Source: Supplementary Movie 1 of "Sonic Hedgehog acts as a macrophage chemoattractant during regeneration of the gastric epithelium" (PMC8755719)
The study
The authors use mice lacking Smoothened (the Hedgehog signal transducer) in myeloid cells, and human organoid co-cultures, to test what Sonic Hedgehog (Shh) signalling to macrophages does during repair of the stomach lining.

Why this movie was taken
It belongs to the human co-culture experiments. Gastric organoids grown from human fundus/corpus tissue were re-plated in Matrigel with macrophages derived from the same patient's blood monocytes. The text refers to this movie for co-culture treated with histamine, which is used to stimulate the organoid epithelium; no untreated or inhibitor-treated panel is shown beside it. It is a single greyscale panel that looks like transmitted light, with no fluorescent marker. The frames carry no labels, clock or scale bar, and the paper gives no frame interval, duration or scale for this movie. The file repeats frames: 484 in all, about 112 distinct. Which objects are macrophages is not marked.

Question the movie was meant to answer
How do the macrophages behave around the gastric organoid epithelium in the histamine-treated co-culture?

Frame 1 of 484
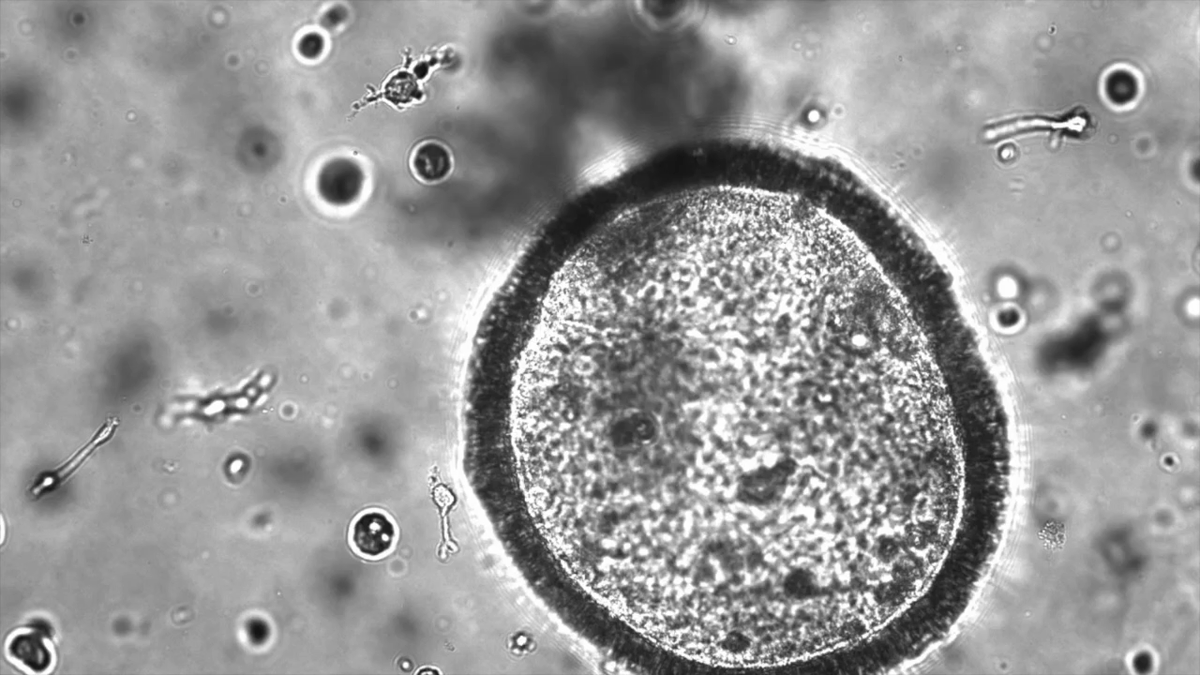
The stomach lining is modelled here as a closed gastric organoid sharing Matrigel with macrophages derived from the same patient. Its epithelium forms a thick, continuous wall whose fine radial striations fit tall columnar cells packed side by side. In such organoids the apical faces normally point into the lumen and the basal faces meet the matrix, so a macrophage would reach the basal side first. The grainy interior is probably mucus and shed cells, perhaps overlaid by out-of-focus epithelium.

In the stomach, histamine acts through H2 receptors on parietal cells to drive acid secretion, and parietal cells are a known source of Shh. Macrophages can sense Shh through Patched and Smoothened. The experiment asks how macrophages behave around the epithelium when histamine stimulates it.

At this point the epithelium looks intact, with a smooth inner border and no visible gap. Several elongated or branched cells in the gel are the likeliest macrophages, because their extended processes suggest cells gripping and probing matrix. One lies just outside the basal surface; others are farther away. The round bodies could be unspread macrophages, dying cells or small epithelial fragments. One frame cannot show whether any cell is migrating toward the organoid.

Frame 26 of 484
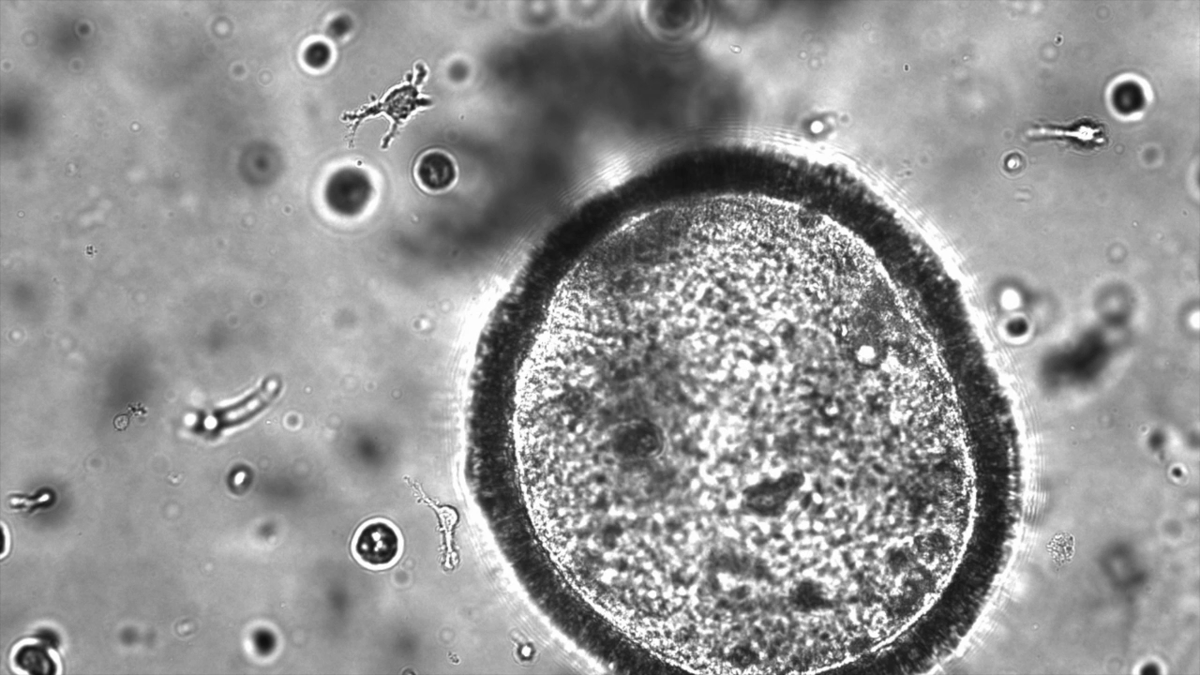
The macrophage-like cells are remodelling their protrusions quickly in the gel, but none makes a clear advance toward the epithelium. The far-left cell loses its long, organoid-facing link all at once. What stays at the link's far end is a small rounded cell with a ragged tuft, close to the mid-left cell, so the link was probably this second cell stretched thin between two neighbours rather than a process pulled back by the first. It now sits compact, as a cell does after its trailing edge lets go and actomyosin contraction draws it in.

The cell at upper right withdrew its long process and then put out a shorter one, while the cell at upper left changed from a trailing chain to several spread arms around a nearly stationary body. This looks like probing.

The cell beside the basal surface stays there and grows a thin process away from the epithelium, so proximity alone does not show attraction. The round bodies only share the slight field drift, which weakens the idea that they are active macrophages. The epithelium remains continuous; its apparent slight broadening is too small to call secretion-driven swelling. Histamine's contribution cannot be separated without an untreated culture.

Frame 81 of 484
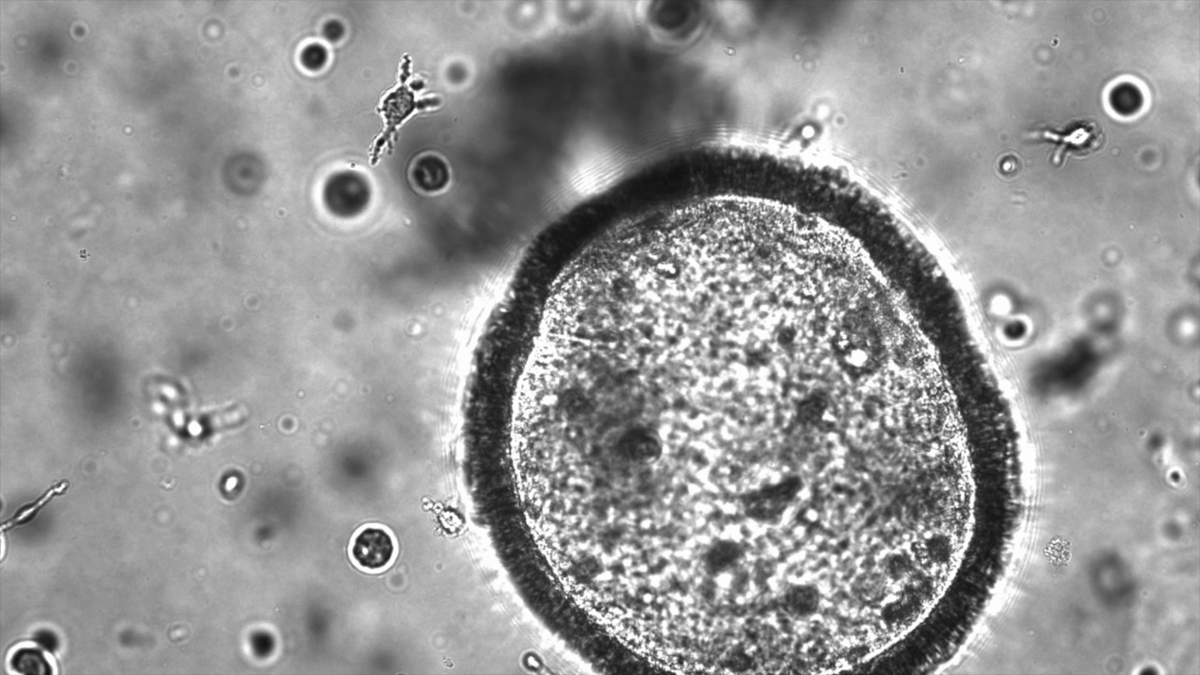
Unlike its neighbours, one small macrophage-like cell migrates, and it goes away from the organoid. The small cell left near the mid-left cell elongates, forms a broad ruffled front and crawls back to the far-left cell with its tail trailing, which fits a lamellipodium in front and contraction behind. It overlaps the far-left cell at the field edge, then stretches out again toward the organoid.

The larger cells mostly reach and retract in place. The cell beside the basal surface pulls in its long outward process and becomes compact, then regrows short projections while its body stays next to the epithelium. The upper-right cell shortens and then branches. The upper-left cell sends one arm as far as the edge of a neighbouring round body, without engulfing it.

My earlier view of the round bodies was too broad: two compact bodies near the epithelium, one above and one below, become elongated, so some are probably living macrophages that had not spread.

The upper-left flank of the epithelium progressively bends inward, making a shallow shoulder without an obvious break. Local epithelial contraction, falling luminal pressure or matrix strain could do this; no macrophage is visibly pressing there.

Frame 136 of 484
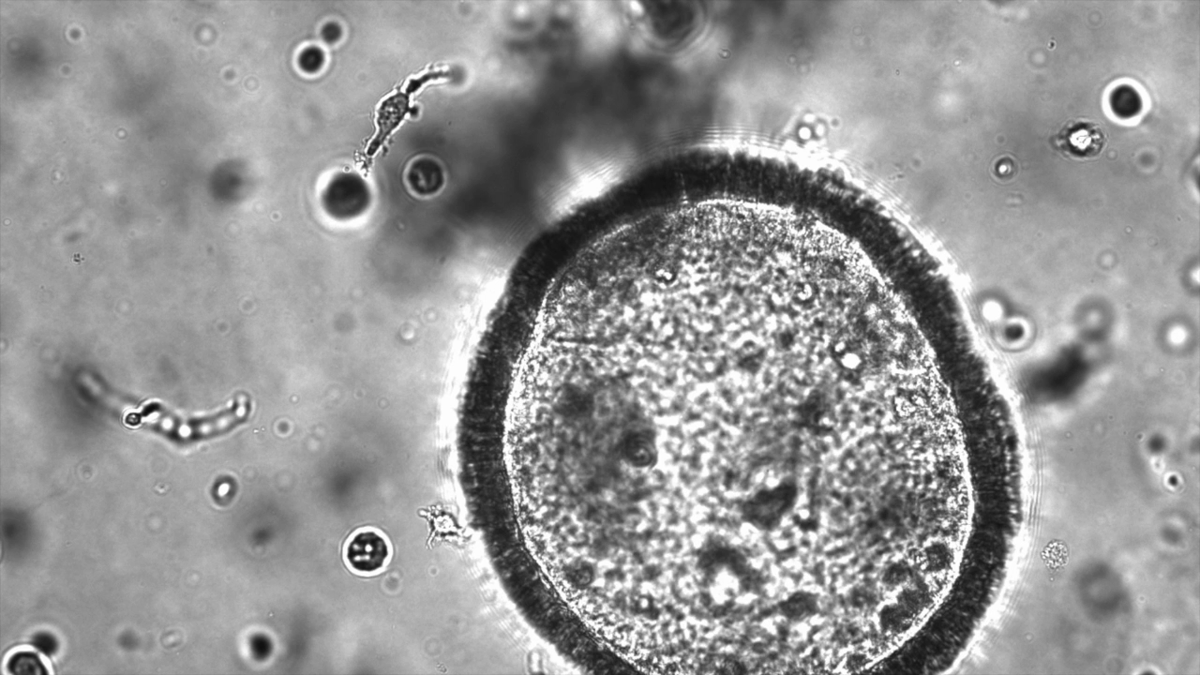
The small motile cell now travels toward the organoid but settles on another cell. Led by a ruffled front, it crosses the gap, reaches the outer part of the mid-left cell and stays there as a compact, then two-lobed body. Its journey shows that this gel permits migration; its stopping point, well short of the epithelium, suggests attraction to the neighbour or guidance along a path already made. The far-left cell has left the field, and the mid-left cell slowly lengthens, mostly away from the epithelium.

The other cells switch shape while their bodies hardly travel. The upper-left cell first shortens its many arms, releasing the round body, then becomes bipolar and reaches it again; this could be sampling or chance, as no engulfment is seen. The upper-right cell stretches a forked process toward the organoid and then collapses it quickly into a compact, ruffled body, probably after losing its grip.

The cell at the basal surface stays and spreads short projections, close enough to touch the epithelium. The spindle-shaped cell above the organoid rounds up again, so spreading is reversible. The epithelial shoulder persists and the wall stays continuous, with no cells gathering there.

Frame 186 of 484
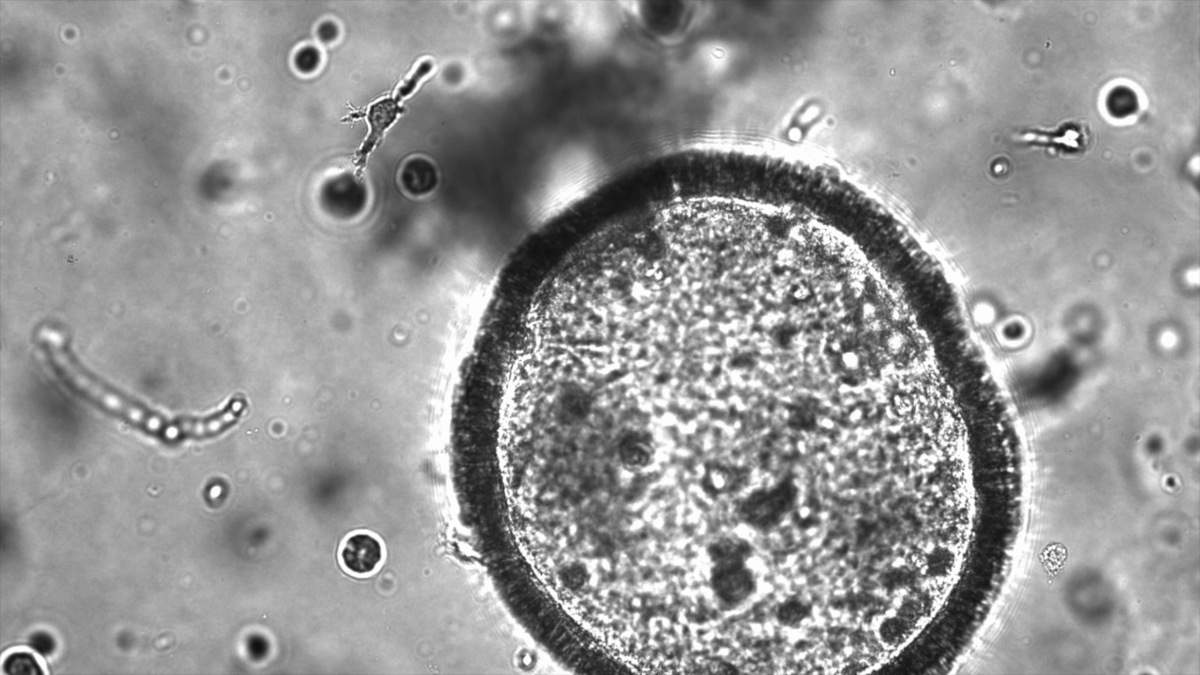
The macrophage-like cell beside the basal surface now closes the last short gap and flattens against the epithelium. Its body shifts inward relative to the drifting field while its outward projections shrink, so it is no longer only remodelling in place. This fits adhesion to basement membrane or basal epithelial cells, although overlap at a different depth could look similar. It does not visibly cross the intact wall, and one short move cannot establish chemotaxis to Shh.

Meanwhile the compact body on the mid-left cell proves to be two small cells. One separates and crawls off, drawing out a long thin strand, probably its own tail or a membrane tether, while the other stays; then the second also leaves by the same route, away from the organoid. The mid-left cell keeps its organoid-facing end anchored and lengthens in the opposite direction throughout. Behind the departing cells a faint line remains in the gel, which could be a track they have opened.

The upper-left cell keeps contact with the round body while sprouting side arms, still without engulfing it. The upper-right cell extends one process toward the organoid, and the cell above re-elongates, confirming reversible spreading. The epithelial shoulder persists.

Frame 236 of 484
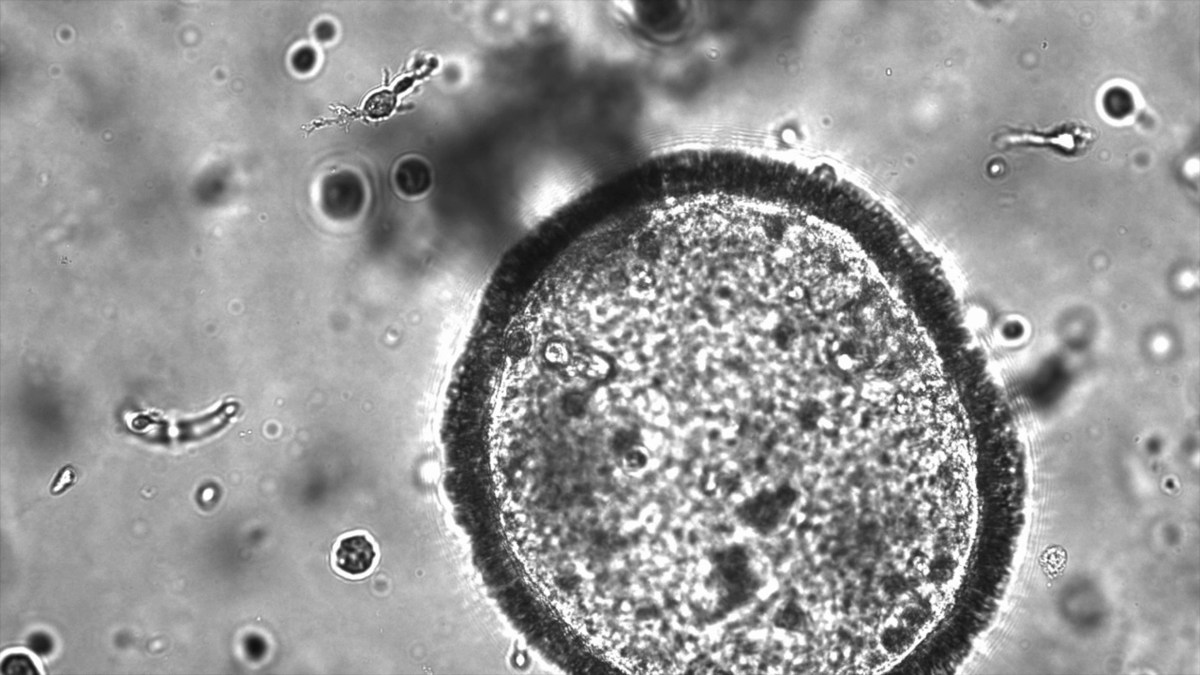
The clearest new activity at the epithelium is on its luminal side. A small swelling on the inner border of the left flank, with a thin strand pointing into the lumen, persists for most of the interval; then the swelling rounds up, the strand breaks into beads and refractile bodies appear where it lay. Epithelial extrusion would fit, but a macrophage above or inside the organoid is possible, and no wall crossing is seen. The flattened basal macrophage thins against the wall and is no longer distinct, so it may have spread further, left or lost focus.

In the gel, the mid-left cell holds its organoid-facing end while its rear shortens, like contraction behind a secure grip. A small cell re-enters from the far left along the earlier route and climbs onto it, and a second follows while the first is still there. If these are the two cells that left, they have turned back within a short time, which favours a reusable track or a local attractant. The upper-left cell releases the round body without engulfing it, then branches away from the organoid, favouring sampling or chance contact. The cell above rounds up again.

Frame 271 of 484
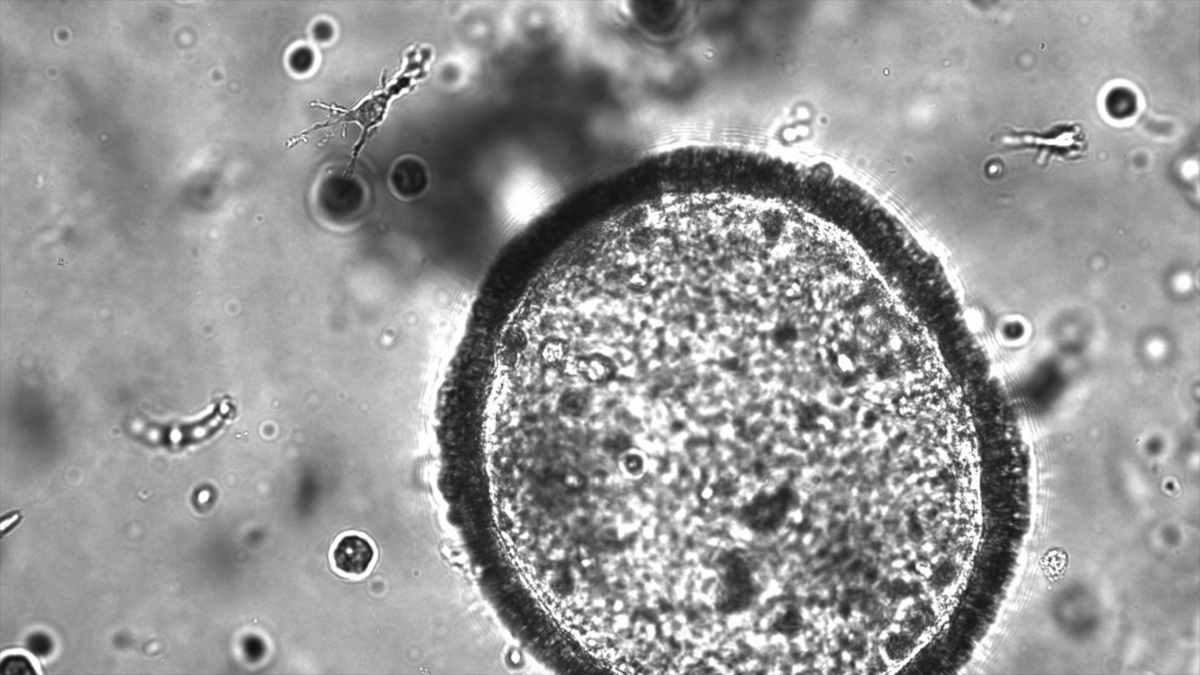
A macrophage-like cell reappears on the basal surface, at or close to the place where one had flattened and become indistinct. First small bright bodies show at the wall, then a lobed body pressed against it. It is probably the same cell, which would mean that it stayed attached and only thinned or changed depth; an arrival from another depth is also possible. The wall beneath it stays continuous.

Away from the epithelium the contacts are brief. The second small cell joins the first on the mid-left cell; one then leaves, trailing a thin strand that stretches and breaks or retracts, while the other stays, and soon the second follows. Both move away from the organoid. Such quick reversals show that stationary cells are not simply trapped by the gel.

The upper-left cell keeps its body in place and grows a new arm steadily to the round body, where it remains. This strengthens the sampling idea, but the target lies out of focus, so contact is uncertain, and nothing is engulfed. The cell above the organoid elongates again, then becomes lobed.

Inside, the swelling and refractile bodies hardly move, which favours shed epithelial material over a crawling macrophage. Slight widening of the organoid could reflect luminal filling or a focus change.

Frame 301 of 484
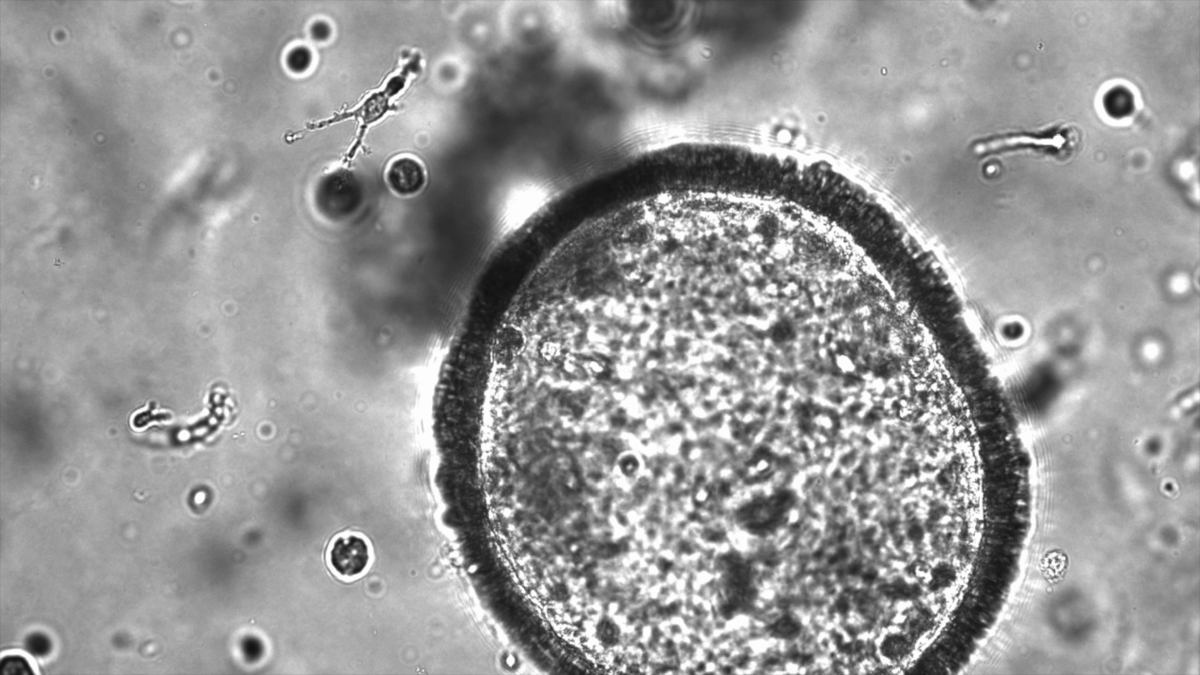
A migrating macrophage-like cell reverses again. It lingers at the far-left edge, nearly disappears, then elongates and quickly reaches the outer end of the mid-left cell, where the two now overlap in a curled, lobed shape. It is probably one of the two small cells that left this way, so the exit was only a brief excursion. Repeated returns make a chance meeting unlikely, but cell-to-cell attraction and reuse of a path through the gel both fit. This movement points toward the organoid, yet it stops at the other cell, well short of the epithelium. The mid-left cell meanwhile pushes its organoid-facing end outward into a new lobed arm.

The lobed cell on the lower-left basal surface keeps its place and changes outline, so this one association persists while the others come and go.

The upper-left cell withdraws side branches and consolidates into fewer arms; the one at the round body shifts its tip without engulfing it. The upper-right cell merges its short prongs into one long process toward the organoid, while its body stays put.

The luminal swelling stays attached to the inner border, granular and more rounded, which fits slow extrusion. A darker patch develops beneath the shoulder, probably wall folding into focus or shadow from the blurred mass outside.

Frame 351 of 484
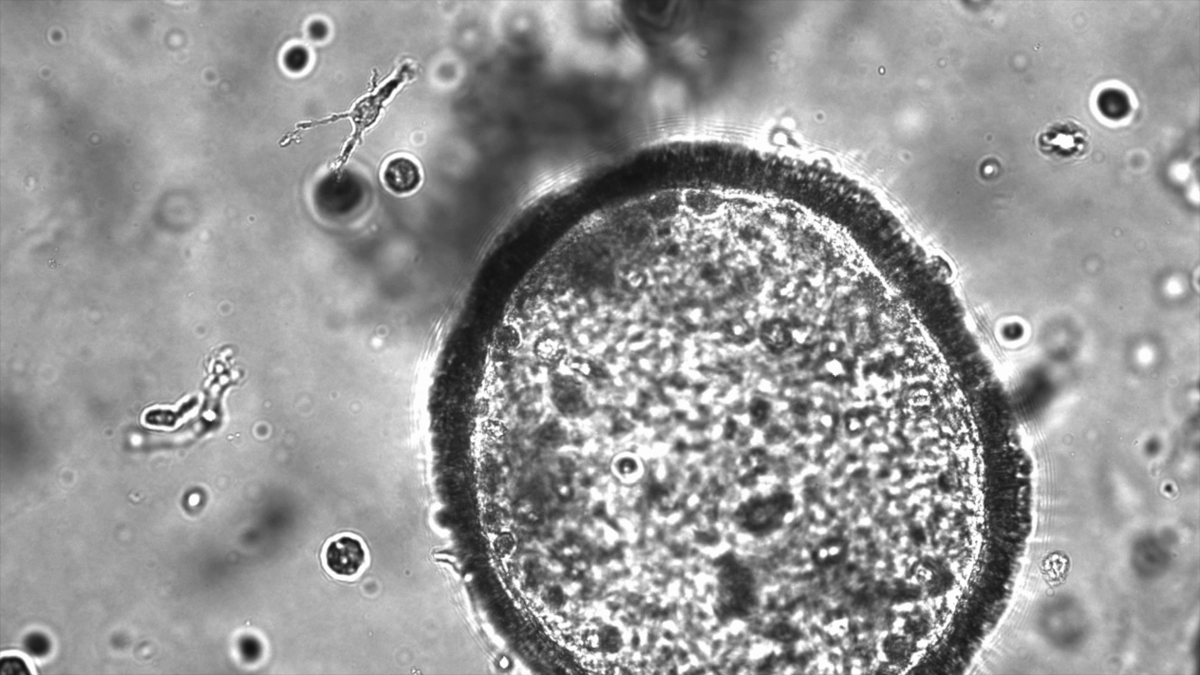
Two small motile macrophage-like cells shuttle to and from the mid-left cell rather than joining the epithelium. Two lobes move off together in tandem, drawing out a strand; then one cell goes on to the field edge and leaves, while the other turns back onto the mid-left cell and stays. The first re-enters, crawls in with a broad front and joins it, so the mid-left cell finally carries both. The returns strengthen the case for local attraction or a reused path in the gel. No cell engulfs another.

The cell on the lower-left basal surface extends a distinct process into the gel, clear evidence that something alive and motile is attached there. Directly across the wall a round granular body appears on the luminal border; the basal cell is still outside, so this is not that cell crossing and is more likely an epithelial cell being shed. A small rounded body also appears late on the right flank, perhaps an adherent macrophage or an epithelial bleb.

The upper-right cell draws in its long organoid-facing process and becomes a compact, lobed body, so reaching again fails to become travel. The cell above the organoid briefly elongates, then rounds up. The shoulder becomes smoother, perhaps through slight luminal refilling, and the wall remains continuous.

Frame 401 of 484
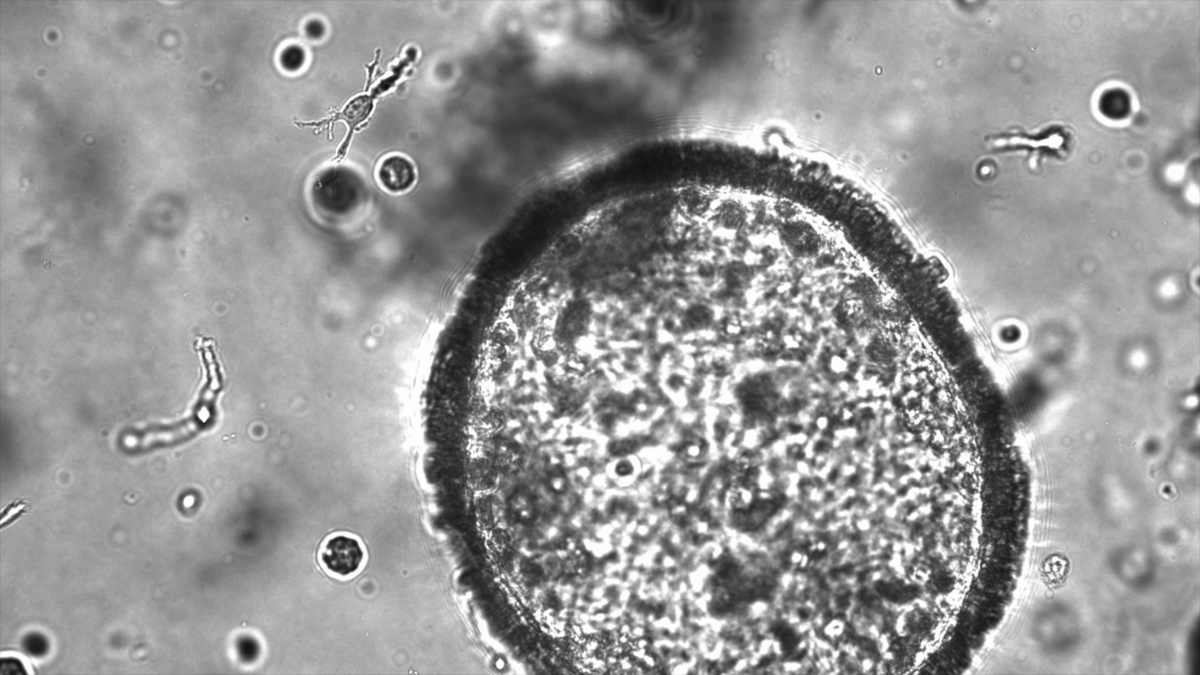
Both small motile cells leave the mid-left cell by the way they came. Side by side they first slide along it, from its outer part to its organoid-facing arm. One then stretches back along the outer part and crawls off toward the field edge; the second pauses on the arm and follows, so that both are seen strung along the same route before the field empties of them. Late in the interval a similar cell re-enters at the far-left edge. Following a neighbour's body or a track through the gel would explain this path without Shh, and a faint line in the gel along the empty route favours a track.

On the lower-left basal surface the attached cell's process draws in and fades, and a compact rounded body then stands at the same place. It is probably the same cell rounding up against the wall, though an epithelial bleb could look alike.

The upper-right cell quickly re-extends a process toward the organoid and keeps it, again without its body travelling. The upper-left cell shortens its outer arm while its contact with the round body holds. The epithelium stays continuous, but its upper-left flank looks angular again, so the smoothing was temporary. Beneath the shoulder, darker luminal clumps sharpen, probably shed material or folded wall shifting in focus.

